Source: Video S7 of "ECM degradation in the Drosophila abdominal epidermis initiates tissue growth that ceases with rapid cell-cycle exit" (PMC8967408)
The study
The authors film histoblasts, the progenitor cells of the adult abdominal epidermis, in living Drosophila pupae, track their divisions and measure tissue mechanics. Larval epidermal cells surround the histoblast nests.

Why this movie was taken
To follow division status and cell-cycle phase during pupal development. Title cards separate the parts. The first part shows wild-type movies (E-cad::GFP, cell outlines; acquired every 2.5 min) with computed labels over tracked cells of the anterior nest that never touch the image edge ('no border' region). Labels include sensory organ precursors and cells that do not divide again before the movie ends; label colours are not given. A later part shows FUCCI nuclear markers (acquired every 10 min): GFP-E2F1 (green) and RFP-CycB (apparently magenta). Green alone means G1, RFP alone S, both (whitish) G2/M. The exact FUCCI driver is unsure. Confocal projections; printed clock in hours after puparium formation (hAPF). Scale bars 50 µm. Dorsal is probably up, anterior left.

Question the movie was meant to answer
How do the division status and cell-cycle phase of histoblasts change over time, and is there any spatial pattern?

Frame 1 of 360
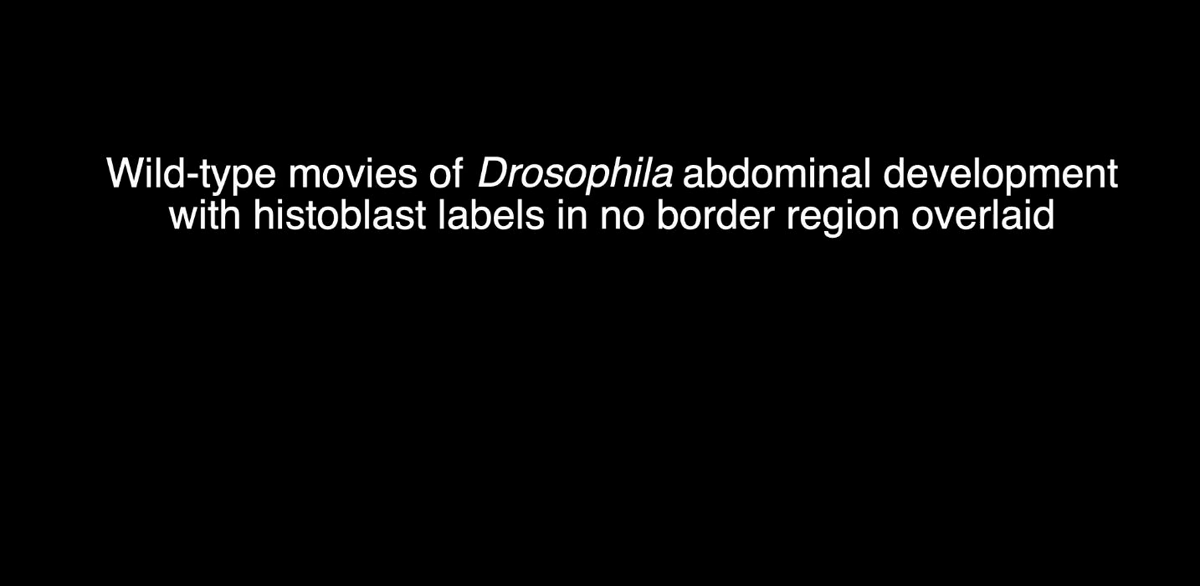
Histoblasts are the diploid progenitors that build the adult fly's abdominal epidermis. From other work, they are set aside in small nests among large, polyploid larval epidermal cells and stay arrested in G2 through larval life. After puparium formation, ecdysone signalling releases them into a few fast cleavage divisions with little growth between them. The cycle then slows as a G1 phase appears, and the nests spread while neighbouring larval cells extrude and die, until histoblasts cover the abdomen. Some become sensory organ precursors, which make the bristles; the rest must eventually stop dividing and differentiate.

How that stop is organised is what this experiment probes: cells could leave the cycle together, one by one, or as a wave across the nest. E-cad::GFP marks the adherens junctions, so each cell can be outlined and its divisions followed. "No division before the movie ends" is a retrospective label, so it suggests cell-cycle exit without proving it; the later FUCCI reporters can test whether such cells rest in G1 or G2.

The tissue's present state cannot be read yet, because this frame is only the title card announcing wild-type movies with labels limited to the no-border region.

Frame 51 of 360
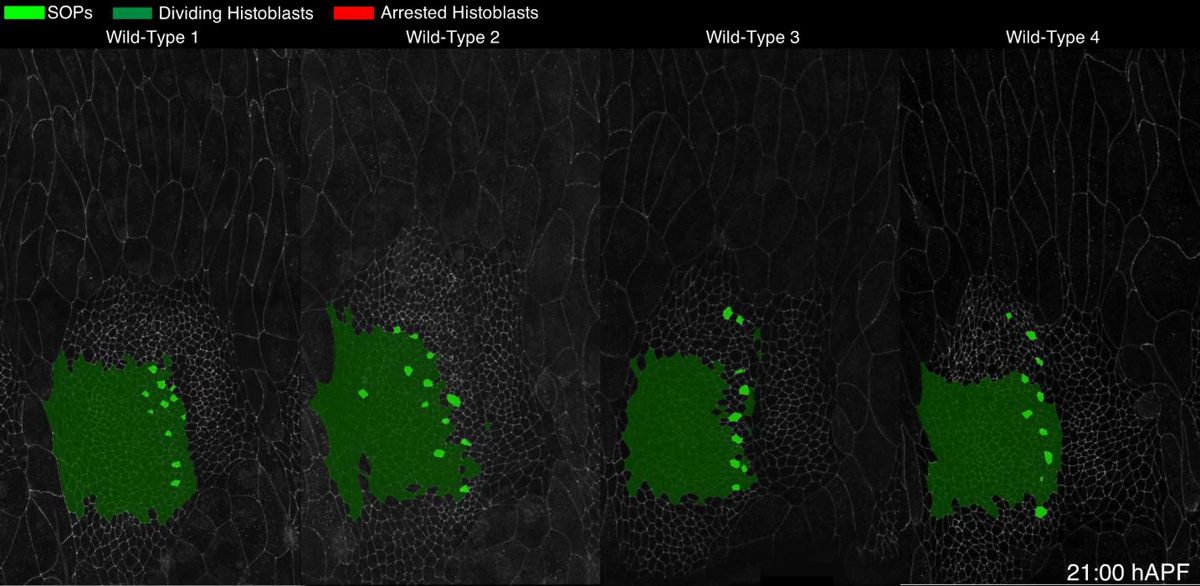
At 21 hAPF the histoblasts are still a proliferating population: in all four wild-type pupae, nearly every tracked cell of the anterior nest carries the dividing label, and no arrested cells are evident. This label means the cell or its descendants will divide again, not that it is in mitosis now. E-cad::GFP outlines small, tightly packed histoblasts beside much larger larval cells, which still cover the flank dorsal to the nests, so there is much territory left to replace.

Sensory organ precursors are the exception to this uniformity. They are scattered singly, mostly near the posterior side of the labelled region in each animal, which fits the bristle-bearing posterior part of the adult tergite. Hedgehog from the posterior compartment patterns this region in other work and may bias where they form. Their spacing would fit Notch-mediated lateral inhibition, though the labels may have been assigned retrospectively, so the timing of fate choice stays open.

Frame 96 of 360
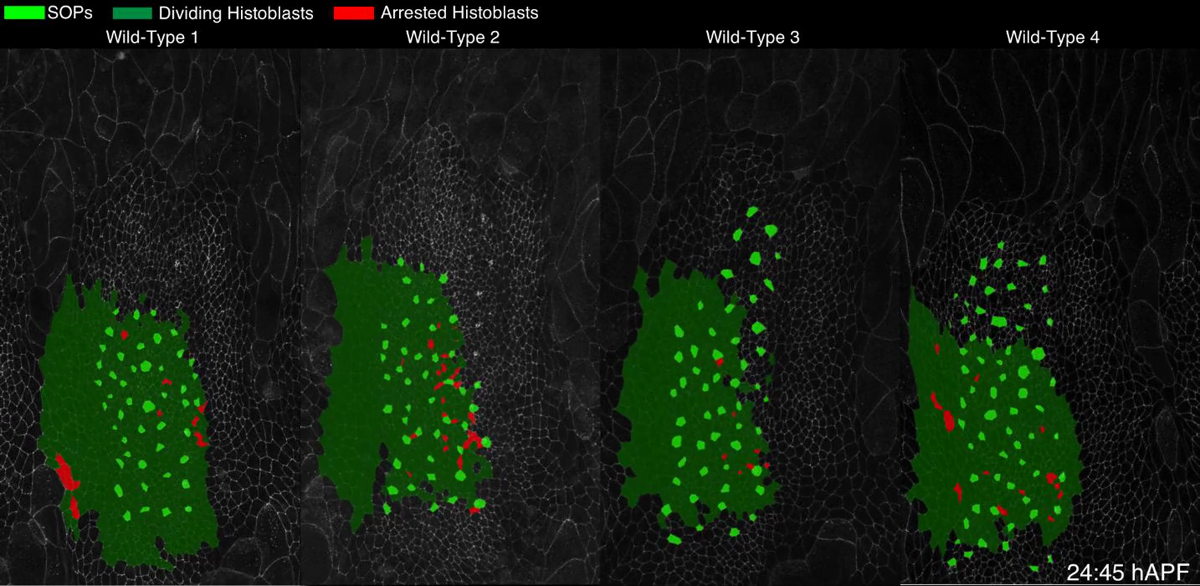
The histoblasts are now setting out the bristle pattern, and the first of them are leaving the cycle while the nest keeps growing. From 21:00 to 24:45 hAPF, labelled SOPs rise from about ten to 45-60 per animal. They appear progressively from the posterior side toward the anterior, reach their anterior limit by about 22:30, then keep filling in between earlier ones until a spaced array covers all but an SOP-free anterior strip. The posterior SOPs noted earlier were therefore the start of a sequence rather than the full bristle field. The even spacing strengthens the case for lateral inhibition through Notch and Delta, while the front may follow a graded patterning cue, though neither signal is imaged.

Arrest follows and looks piecemeal. A cell at the anterior margin of animal 1 is labelled by 22:15; others then appear singly or in small clusters, mostly posteriorly among the SOPs, most numerous in animal 2. Large arrested cells also lie anteriorly in animals 1 and 4. Only about 2% of the labelled area is arrested at 24:45, so a stop shared across the nest is unlikely at this stage; individual lineages probably take their last division at different times.

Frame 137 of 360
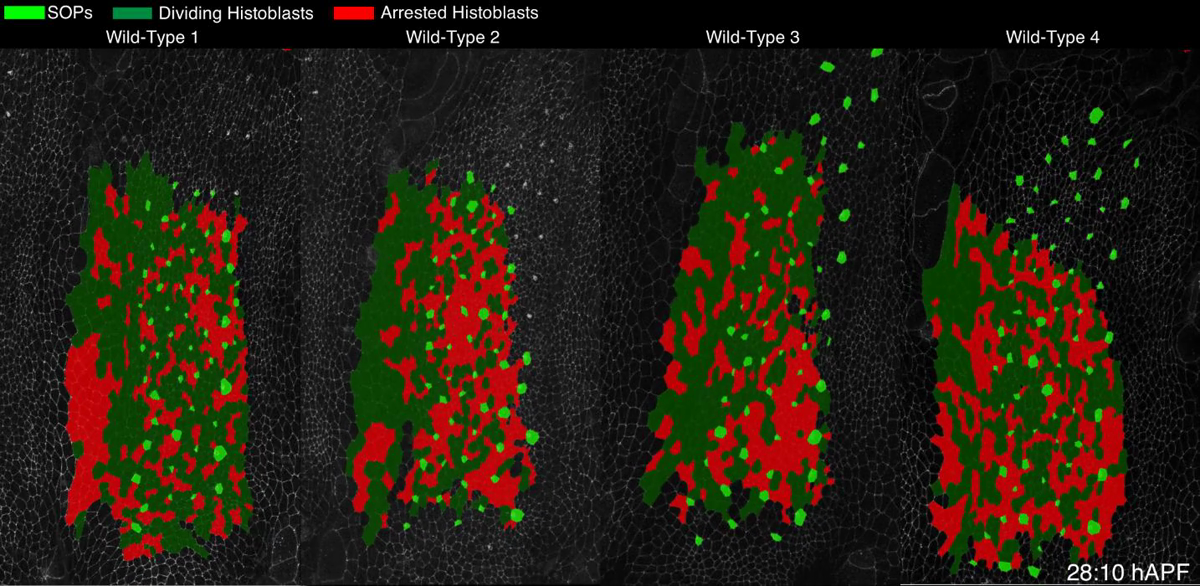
Cell-cycle exit now spreads through the nest over about three hours: arrested histoblasts go from a scattering at 24:45 hAPF to roughly a third to a half of the labelled area at 28:10, with the steepest rise after about 26:30. Arrest grows from the posterior SOP field and from the anterior margin, often earlier ventrally. Histoblasts just anterior to the SOPs, especially dorsally, keep dividing longest, so exit is regionally biased rather than one front crossing the nest.

Within each region, dividing and arrested cells remain intermingled. Arrested clusters probably include sister cells from a shared last division, although local signals could also make neighbours stop together. A temporal cue combined with lineage-specific timing would fit this pattern, but neither is imaged.

Meanwhile, the tissue keeps expanding. Small histoblasts now occupy dorsal areas where large larval cells lay, and the labelled patch lengthens dorsally, so replacement continues while proliferative capacity falls. Many SOPs show smaller apical outlines, perhaps through constriction or division.

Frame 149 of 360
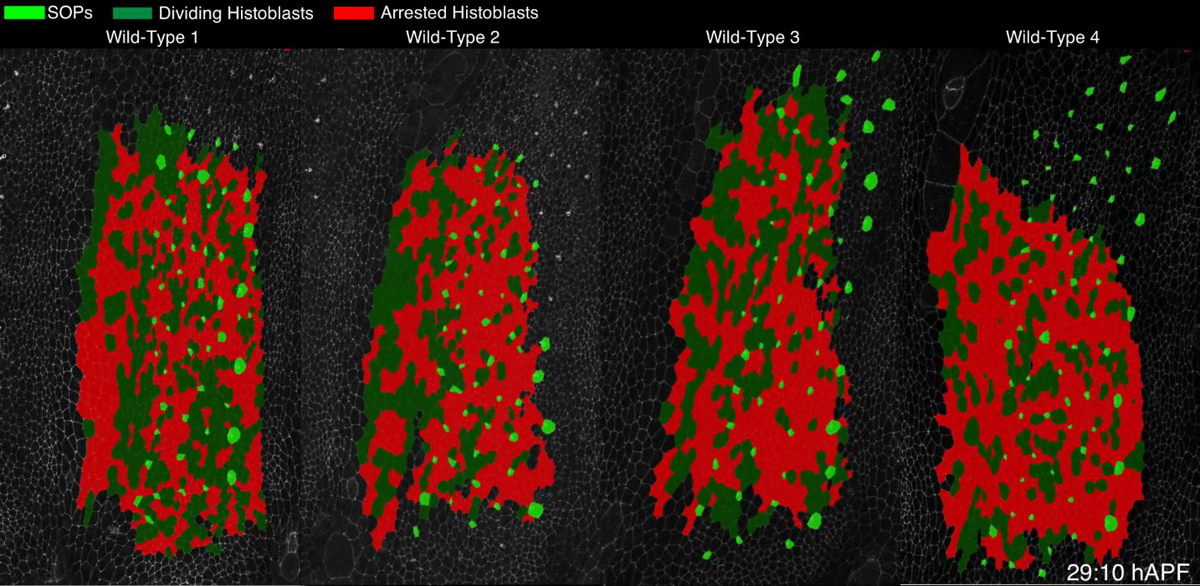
Most histoblasts are now making their last division within a short window. In one hour arrest goes from a minority to the majority of the labelled area, reaching roughly three-quarters in animal 4. Because the label is retrospective, a cell should switch when its final mitosis yields daughters that stay undivided, so this rise largely reads out terminal divisions. The piecemeal exit I described earlier fits the early leavers; the bulk stops more nearly together, suggesting a shared temporal cue, not imaged here.

Arrested cells have joined into a continuous sheet, leaving the still-dividing cells as small, rounded islands, probably single cells or small groups awaiting a last mitosis. Regional bias persists: anterior strips in animals 1 and 2 hold out, whereas animal 4's breaks up within the hour. Even there, arrest appears in patches rather than advancing as one clean front.

One SOP in animal 4 enlarges, then narrows, perhaps rounding for division; daughters are not resolved.

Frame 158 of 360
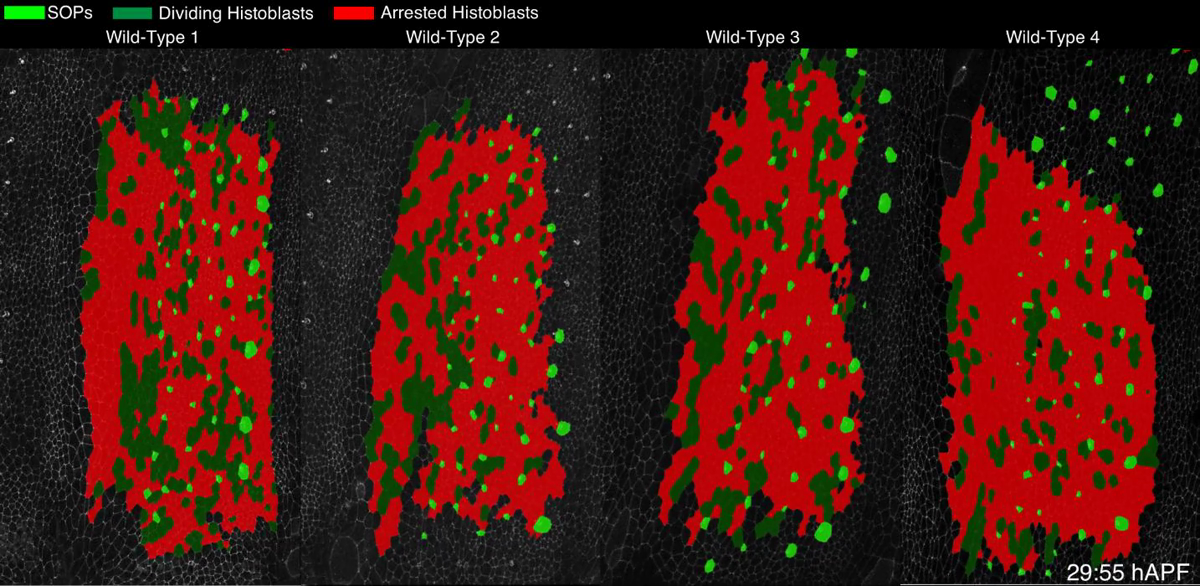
The bulk of the terminal divisions has now taken place. Over 45 minutes the arrested label spreads steadily, reaching nearly three-quarters of the labelled area in animal 1, just over three-quarters in 2 and 3, and about five-sixths in 4. This narrow window across four pupae supports a shared developmental timer, while animal 4's lead may reflect small staging differences or natural variation.

Arrest advances by conversion of cells throughout the nest, so the anterior holdout strips in animals 2 and 3 break into fragments rather than being overrun from one side. Animal 1 keeps a cohesive dividing group just anterior to the ventral SOPs, and animal 4 a dorsal-anterior cluster. Neighbours there probably share a delayed schedule through lineage or position.

In animal 4, several SOPs briefly enlarge and some positions then hold smaller, paired outlines. This strengthens the division interpretation: abdominal SOPs are known to begin their asymmetric divisions at about 27-28 hAPF (PMC2409322), but sister fates cannot be read here.

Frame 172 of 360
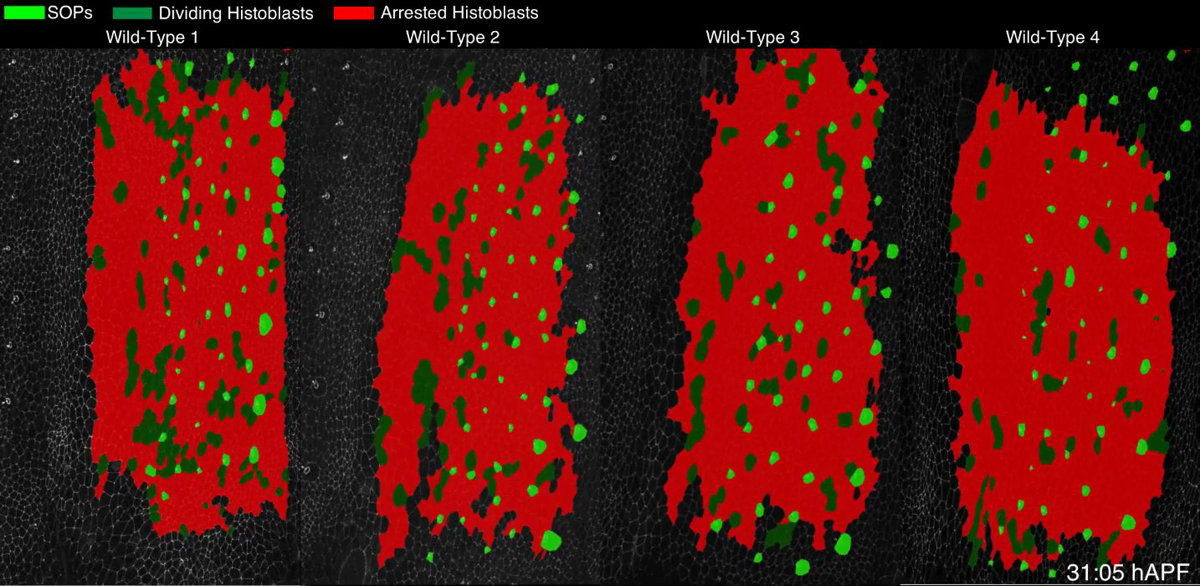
The nest has entered the tail of its proliferative phase: over 70 minutes the arrested label rises to about nine-tenths of the labelled area, slightly less in animal 1 and more in animal 4. Animal 1's ventral dividing group only now breaks into small clusters.

Exit can be locally abrupt. In animal 4 most of the dorsal-anterior holdout strip converts together by 30:20, having been intact minutes before, leaving only a few isolated cells that persist past 31:00. Neighbours there probably made their last divisions almost together, through shared lineage or a local cue. The stragglers elsewhere are single cells or short dorsoventral files, many among or just anterior to the SOPs, and they disappear more slowly.

The labelled patches in animals 2 and 4 still lengthen dorsally, and a large, probably larval, cell at animal 4's dorsal-anterior edge shrinks. With so few dividing cells left, further spreading probably depends increasingly on enlargement or reshaping of arrested histoblasts.

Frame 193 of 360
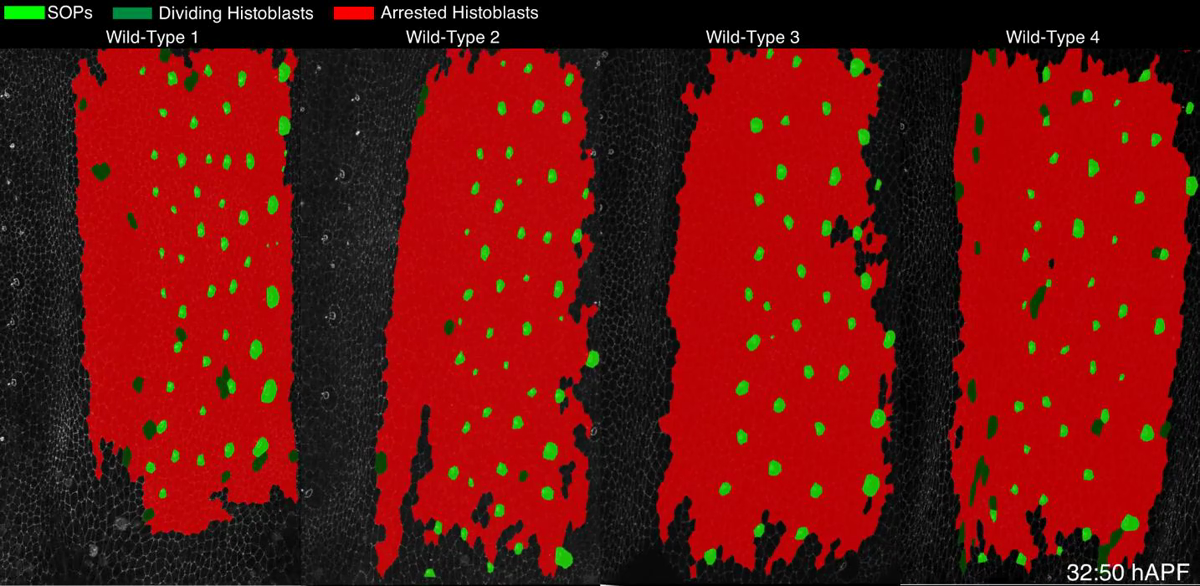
The histoblasts have all but finished proliferating: between 31:05 and 32:50 hAPF the remaining dividing patches dwindle to about a dozen in animal 1, four in animal 2, and none visible in the labelled area of animal 3. Most convert before about 32:15, in place and scattered, so exit ends cell by cell rather than with a final front. Animal 4, which led the bulk arrest, now keeps the most stragglers, about sixteen patches, along its anterior margin and ventral-anterior corner, so the timing of the bulk does not predict that of the last cells. Several late dividers touch SOPs; local signalling could delay them, but chance is possible among so many SOPs. Because arrest is defined retrospectively, near-completion may be partly imposed by the movie's end.

The tissue nevertheless keeps spreading: the labelled patches of all four animals widen along the anterior-posterior axis by about 7-9%, while their dorsal ends reach the edge of the field. With so few divisions left, this supports spreading by enlargement or reshaping of arrested cells. SOP outlines also expand, their median area rising by a third to nearly double, so the earlier narrowing was not lasting.

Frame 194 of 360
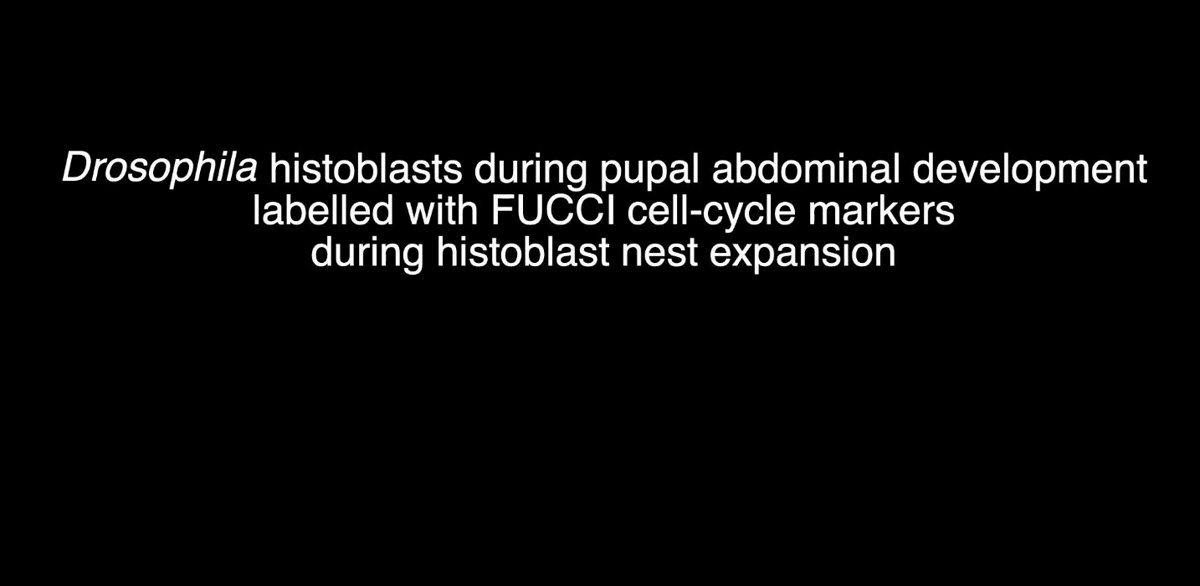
The histoblasts' state cannot be read here, because this card only introduces the second experiment: FUCCI-labelled histoblasts during nest expansion. It moves the question from whether a cell divides again to which phase it occupies, which the retrospective arrest label could not show.

FUCCI reads the cell's own protein-destruction machinery. From other work, CRL4-Cdt2 degrades GFP-E2F1 during S phase, while APC/C degrades RFP-CycB from late mitosis through G1. GFP alone therefore marks G1, RFP alone S, and both G2 or M.

If the terminal divisions lead into G1 arrest, GFP-only nuclei should accumulate across the nest, mostly between about 26:30 and 30 hAPF, and persist; a G2 arrest would leave both reporters on. A long G1 before another division could look the same at first, so persistence matters. SOPs may differ from their neighbours, since in other bristle lineages they pause in G2 before dividing.

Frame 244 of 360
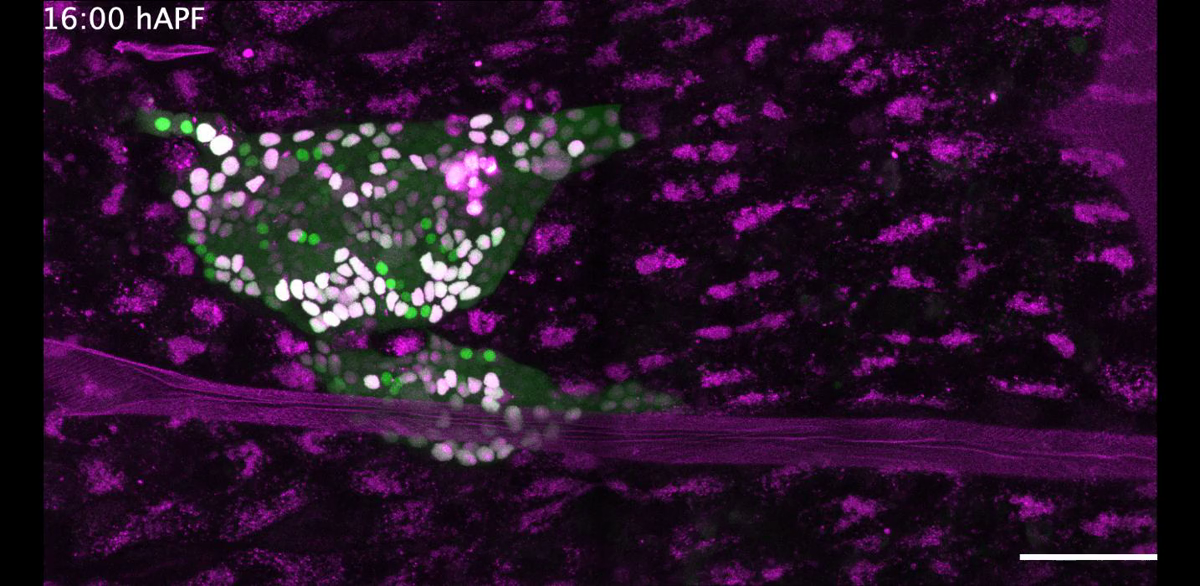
At 16:00 hAPF, five hours before the first wild-type sequence began, the histoblasts are cycling actively, with a short G1. Most bright nuclei carry both FUCCI reporters, placing them in G2 or M, while GFP-only G1 nuclei are few and often sit in pairs, probably newly born sisters. If phase lengths are steady, their scarcity means cells soon re-enter S. This is the opposite of the G1 build-up expected at arrest, so it gives a useful baseline.

The phases are mixed but locally clustered: double-positive nuclei are packed along the larger nest's edge facing the smaller nest, whereas many interior nuclei are dim or weakly RFP-biased, probably in or just leaving S. Neighbours may share timing through recent common ancestry, but one time point shows no wave.

GFP is confined to the nests, suggesting histoblast-specific expression, so the granular signal in the surrounding larval territory is probably autofluorescence rather than S phase. The bright clump inside the nest may be dying cells or haemocytes with engulfed debris.

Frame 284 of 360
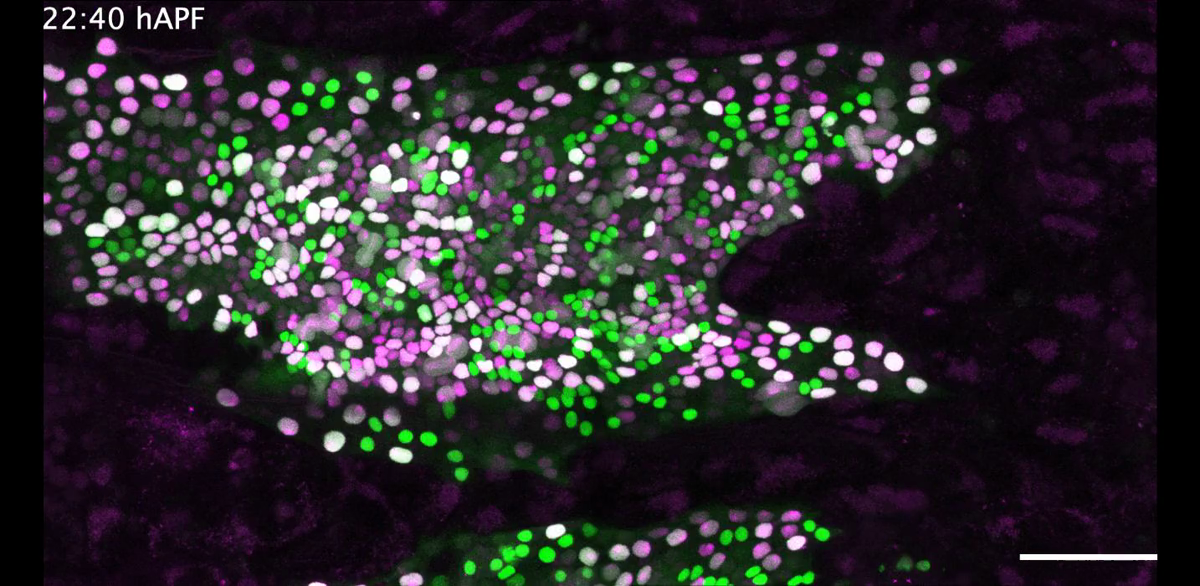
The histoblasts shift from a population mostly in G2 to a mosaic of phases with many more cells in G1, while the two nests fuse and spread. They meet by 17:10 hAPF. Double-positive G2/M nuclei dominate around 18:10-19:20; GFP-only nuclei, often paired or clustered, then accumulate, and by 22:40 they intermingle with RFP-rich and double-positive nuclei throughout. Enlarged, diffusely labelled cells are probably in mitosis, with reporters released from the nucleus, so the G1 gain comes at least partly from fresh divisions.

At 21 hAPF nearly all tracked wild-type cells still had divisions ahead, so this G1 rise probably reflects a G1 phase inserted into a slowing cycle rather than exit. Phases cluster locally, without a clear front.

Two arms of the fused nest advance across larval territory around a lagging notch. Nuclei at their margins sit further apart, suggesting that leading cells spread while divisions supply more cells. The bright clump's disappearance from its original place favours haemocytes or cleared debris.

